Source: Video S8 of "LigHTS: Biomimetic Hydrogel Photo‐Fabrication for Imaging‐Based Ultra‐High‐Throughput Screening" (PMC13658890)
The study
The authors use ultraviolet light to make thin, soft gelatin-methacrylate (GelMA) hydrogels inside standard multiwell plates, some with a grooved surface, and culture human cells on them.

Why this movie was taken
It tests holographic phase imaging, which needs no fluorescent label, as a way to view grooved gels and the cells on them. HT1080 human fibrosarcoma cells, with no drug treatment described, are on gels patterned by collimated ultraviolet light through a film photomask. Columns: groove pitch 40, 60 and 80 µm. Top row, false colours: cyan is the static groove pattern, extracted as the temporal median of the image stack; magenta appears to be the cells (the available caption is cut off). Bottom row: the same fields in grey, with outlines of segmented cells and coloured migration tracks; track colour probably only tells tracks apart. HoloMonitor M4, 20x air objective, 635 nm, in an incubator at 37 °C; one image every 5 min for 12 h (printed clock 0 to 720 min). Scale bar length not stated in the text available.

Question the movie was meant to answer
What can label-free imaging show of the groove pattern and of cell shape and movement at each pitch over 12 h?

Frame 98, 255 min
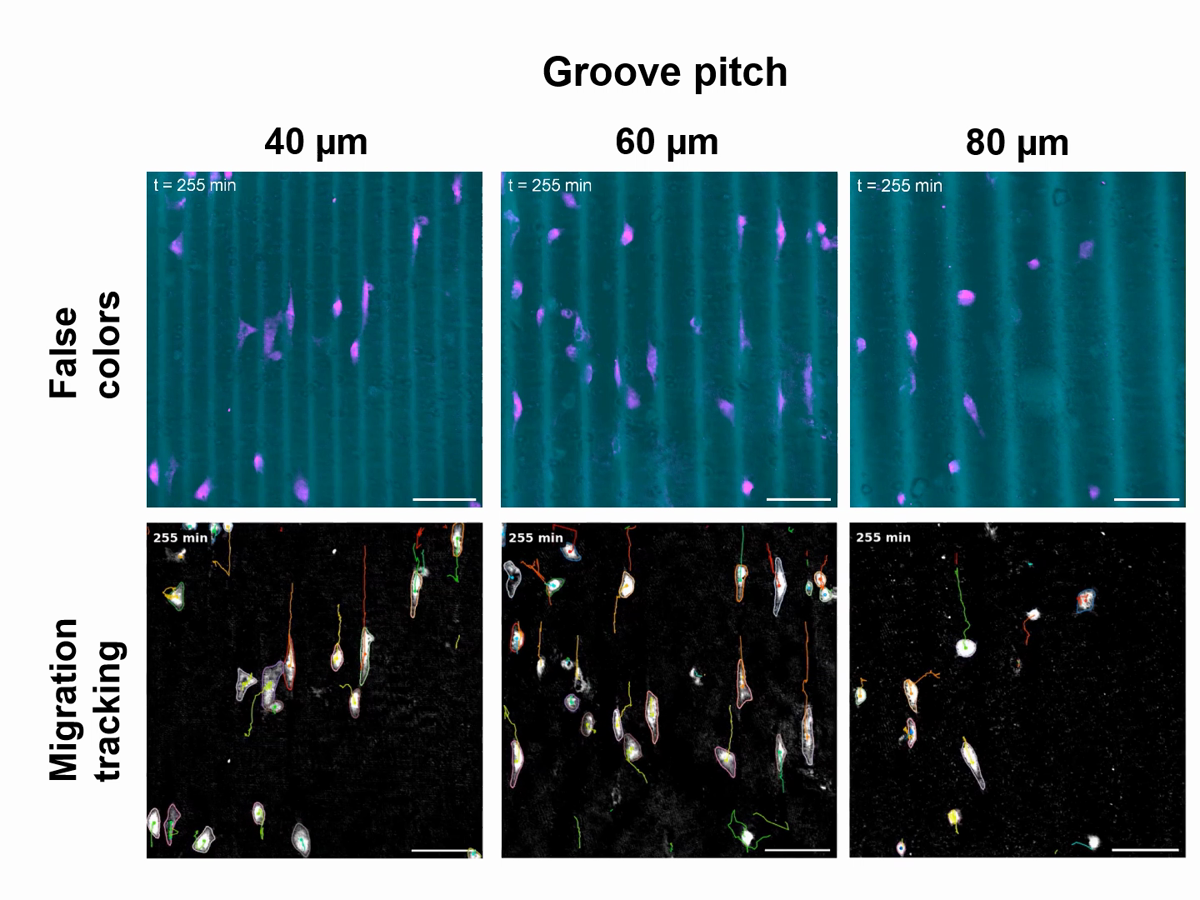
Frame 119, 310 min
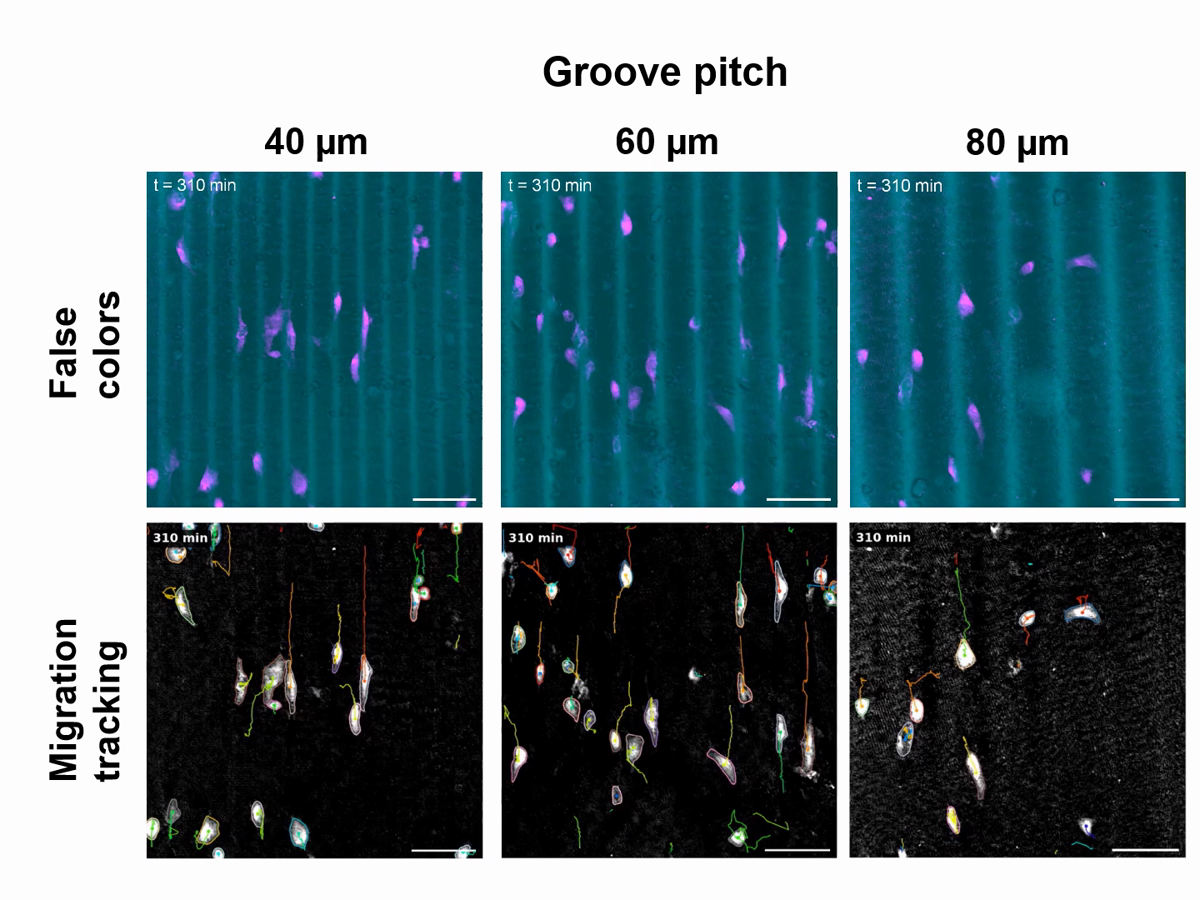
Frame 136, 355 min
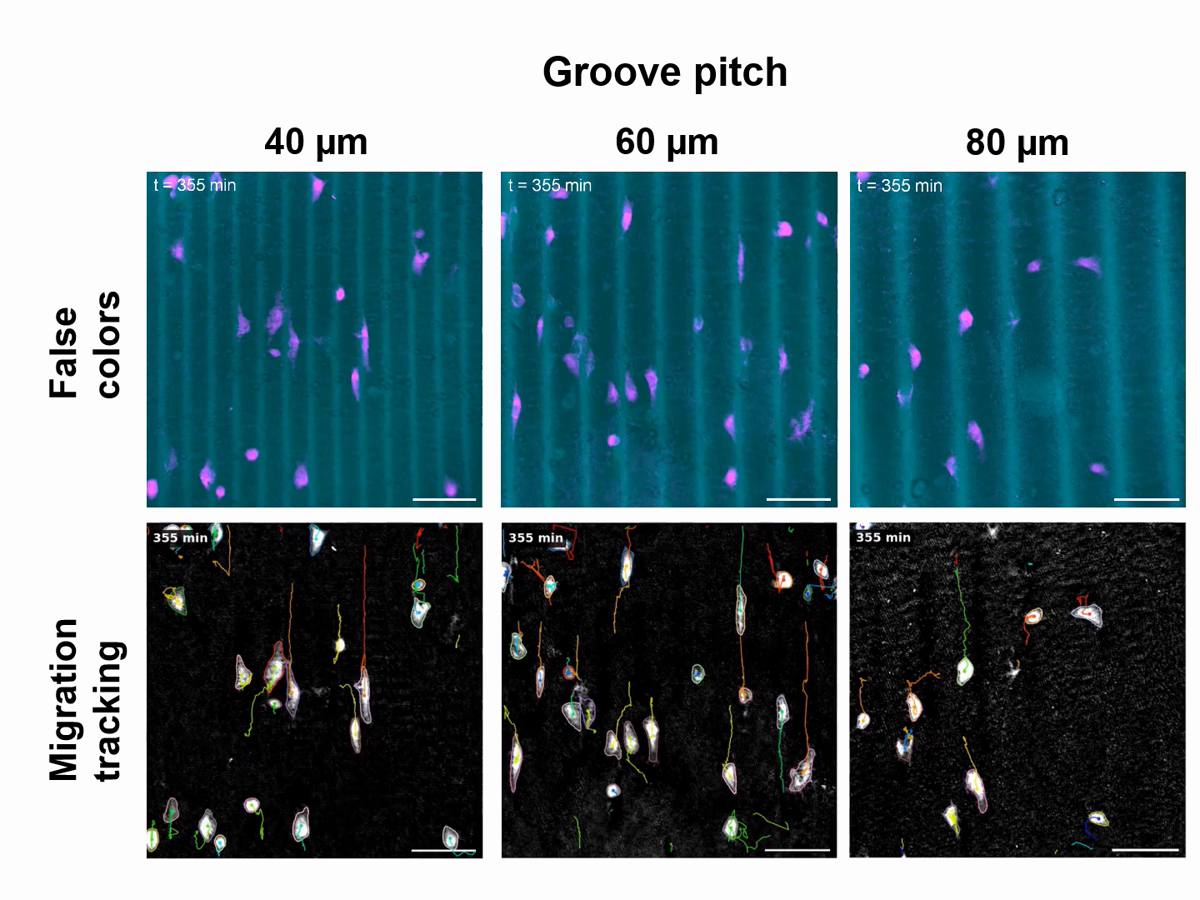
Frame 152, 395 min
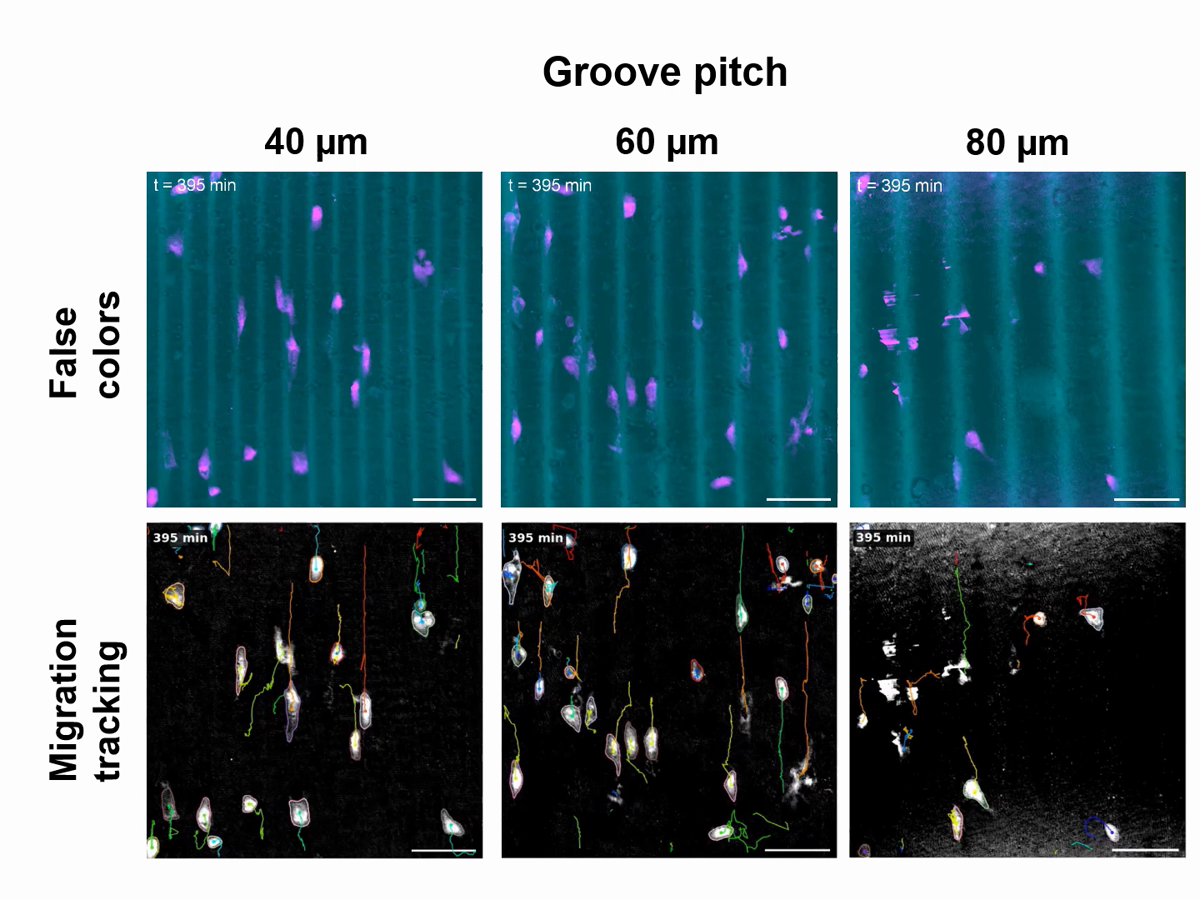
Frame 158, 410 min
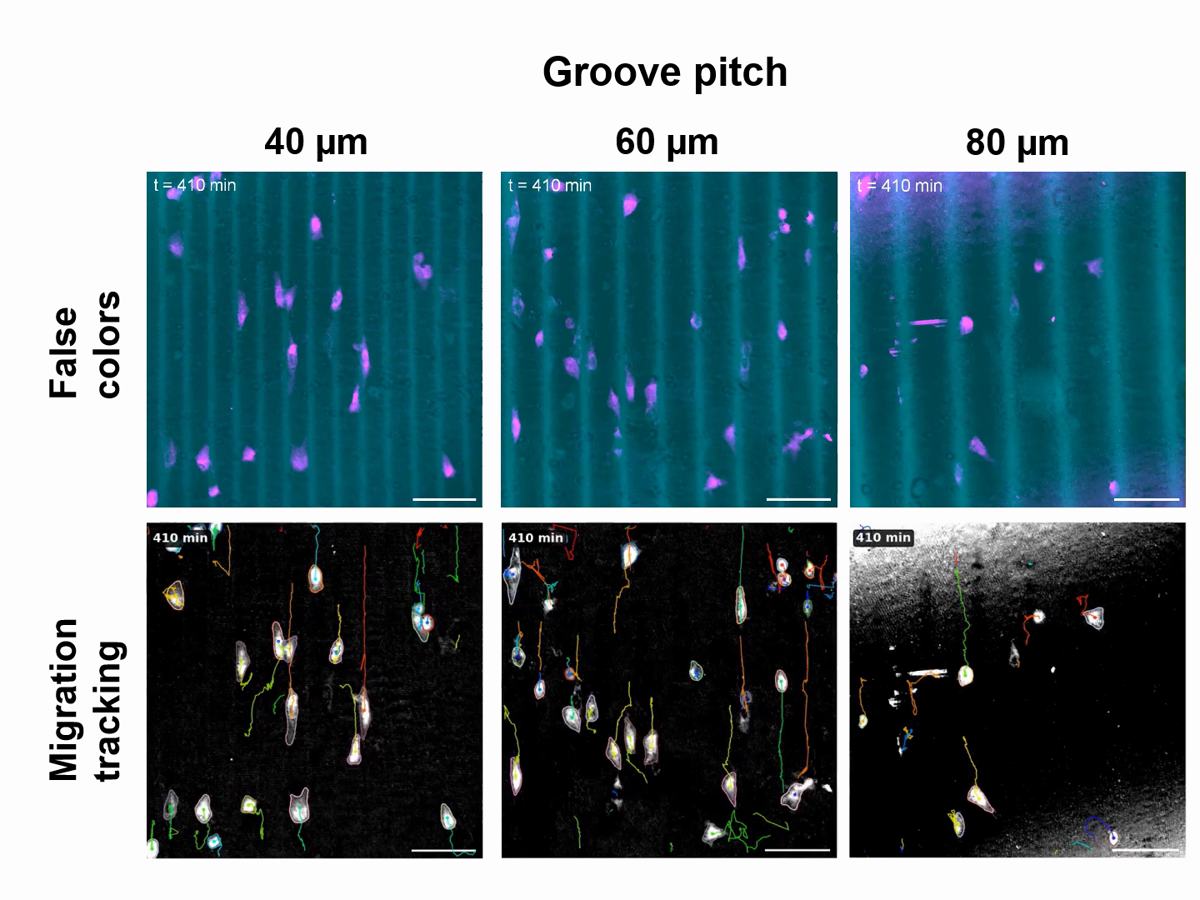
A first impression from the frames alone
Two opposing runners pass side by side, then one loses its guided shape while the other speeds up. Seen: the two cells lie beside each other at about 245-310 min, on parallel tracks less than one pitch apart. The downward cell frays from about 290 min and splays by 325 min. The upward cell crept slowly from about 160 to 310 min. It then covers several times that distance between about 325 and 550 min, so its mean speed appears to rise two- to threefold. The notes treat the failed run and the opposite run separately. Inference: a lateral encounter may have disturbed one cell's polarity and reinforced the other's, like contact inhibition across neighbouring lanes. Coincidence is possible with one pair. The sub-pitch spacing also suggests that guided paths are not restricted to one position per groove repeat.

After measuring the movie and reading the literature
Two cells pass; no sign of mutual influence
Two cancer cells crawling in opposite directions pass about 28 µm apart on a grooved gel; one loses its shape as its front reaches a speck in its path and the other regains a speed it already had, but shape losses and speed changes of this kind are common in the same film, so one pair gives no good evidence that the cells affected each other.

In the 60 µm field one HT1080 cell crawls down near the right edge while another crawls up in the adjacent lane. They do pass. They are level at about 280 min, 43 µm apart centre to centre, with a visible gap of about 23-33 µm. The sub-pitch spacing is ordinary here: all 25 long tracks in this field lie 5-21 µm to either side of a bright groove band, and these two cells face each other across one trough. The 40 and 80 µm fields do not show so tight a pattern.

What cannot be tested comes first. There is no membrane label and no record of gel deformation, and this is one pair. Cause is therefore inference throughout.

The upward cell does not gain a new speed. It moved at 0.66-1.32 µm/min between 135 and 215 min, slowed to 0.20 at 215-270, and returned to 0.95 at 330-400. On the first reader's windows the rise is 1.5-fold, not two- to threefold. Doublings over an hour occur in 45 of 50 long tracks counted.

The downward cell does lose its spindle shape, from elongation above 4 at 319 min to 1.6 at 332. The first reader missed a speck fixed in its lane until about 266 min. The cell's tip reaches it at 280-293 min and frays there, and a speck later rests about 27 µm away. I think debris as the cause is about even odds. Against it, only 1 of 3 detected speck contacts was followed by a clear loss of shape, while 13 of 55 tracks lose their shape with no speck contact detected. Three of seven such losses in this field fall at 295-305 min, but no focus or background jump was found.

I tested passing itself in Videos S5 and S7, in four grooved fields. The test recovers injected effects. Speed doubling is not raised in any field. Stopping or reversal is raised in one of four (40 µm, +0.08, interval 0.03 to 0.14), which goes against my reading, and not at 60 µm. In the main film some pairs pass steadily and one pauses and resumes.

The nearest paper opened reports that HT1080 cells colliding with their own kind keep moving forward, which argues against contact inhibition. Coupling through soft gelatin is known for keratocytes and stays possible at low odds. The source text read, Figure S9 and Figure S11 do not discuss passing pairs; main figures were not available. Verdict: the pass and shape loss are real, the speed claim is overstated, and mutual influence is unsupported.

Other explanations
A. Contact inhibition across lanes (about 3%). For: level in time and space; the upward cell slows on approach and resumes. Against: no visible contact; spindle kept for about 40 min after the cells are level; homotypic HT1080 collisions go forward (PMC6589087). B. Non-contact coupling through the soft gel (about 7%). For: pause at 215-270 min; keratocyte displacement fields on gelatin overlap at 37-45 µm (PMC6396918); one 40 µm pass also pauses (0.58, 0.09, 0.61 µm/min); S7 40 µm shows +0.08 stops. Against: no excess in the other three fields, including 60 µm; no doubling excess in any; mixed outcomes in this film. C. Field-wide disturbance near 300 min (about 5%). For: 3 of 7 automatic shape losses in the 60 µm field fall at 295-305 min, including the spindle one lane further left; one of the three rounds up and later appears as two cells, looking like division. Against: no jump in background, sharpness or median elongation of the field (2.14 at 295, 2.07 at 338 min). D. Codec or imaging artefact as sole cause (about 5%): steps are blocky, but end states persist in both rows.

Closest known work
Nearest: PMC6589087 (passages opened): homotypic HT1080 collisions continue forward (n>=6 collisions), with repulsion only from epithelial cells. Same line; differs in real contact, not on grooved gel. PMC3773336 (passages): head-on collisions on lines, speed drop then rise tied to reversal; here no contact or reversal. PMC5161303 (passages): model and list of reversal, sticking, walk-past, chaining. PMC6396918 (passages): keratocytes on gelatin turn before touching through gel strain; different cell, head-on. PMC5691206 (abstract only): cell sheets take up and clear microparticles. What is left as new: only a single pass at a visible gap on GelMA grooves, with no demonstrated effect.

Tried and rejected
Drift: none. Membrane contact: none visible at three thresholds, though thin protrusions could be missed. Speed gain as special event: fails against the film's own tracks. Passing pairs as a class: mixed in this film, no consistent excess in S5/S7, except S7 40 µm stops +0.08. Speck as general cause of shape loss: not supported beyond this event. Focus or field change at 290-340 min: none found. Two scripts returned nothing; a check tracked image borders and was discarded. Sub-pitch spacing: in the 60 µm field all 25 tracks sit 5-21 µm to one side or other of a bright band, and these two at +9 and -12 µm, so two positions per period fit; the 40 and 80 µm fields (21 and 8 tracks) do not show the same tight pattern. Not pursued.

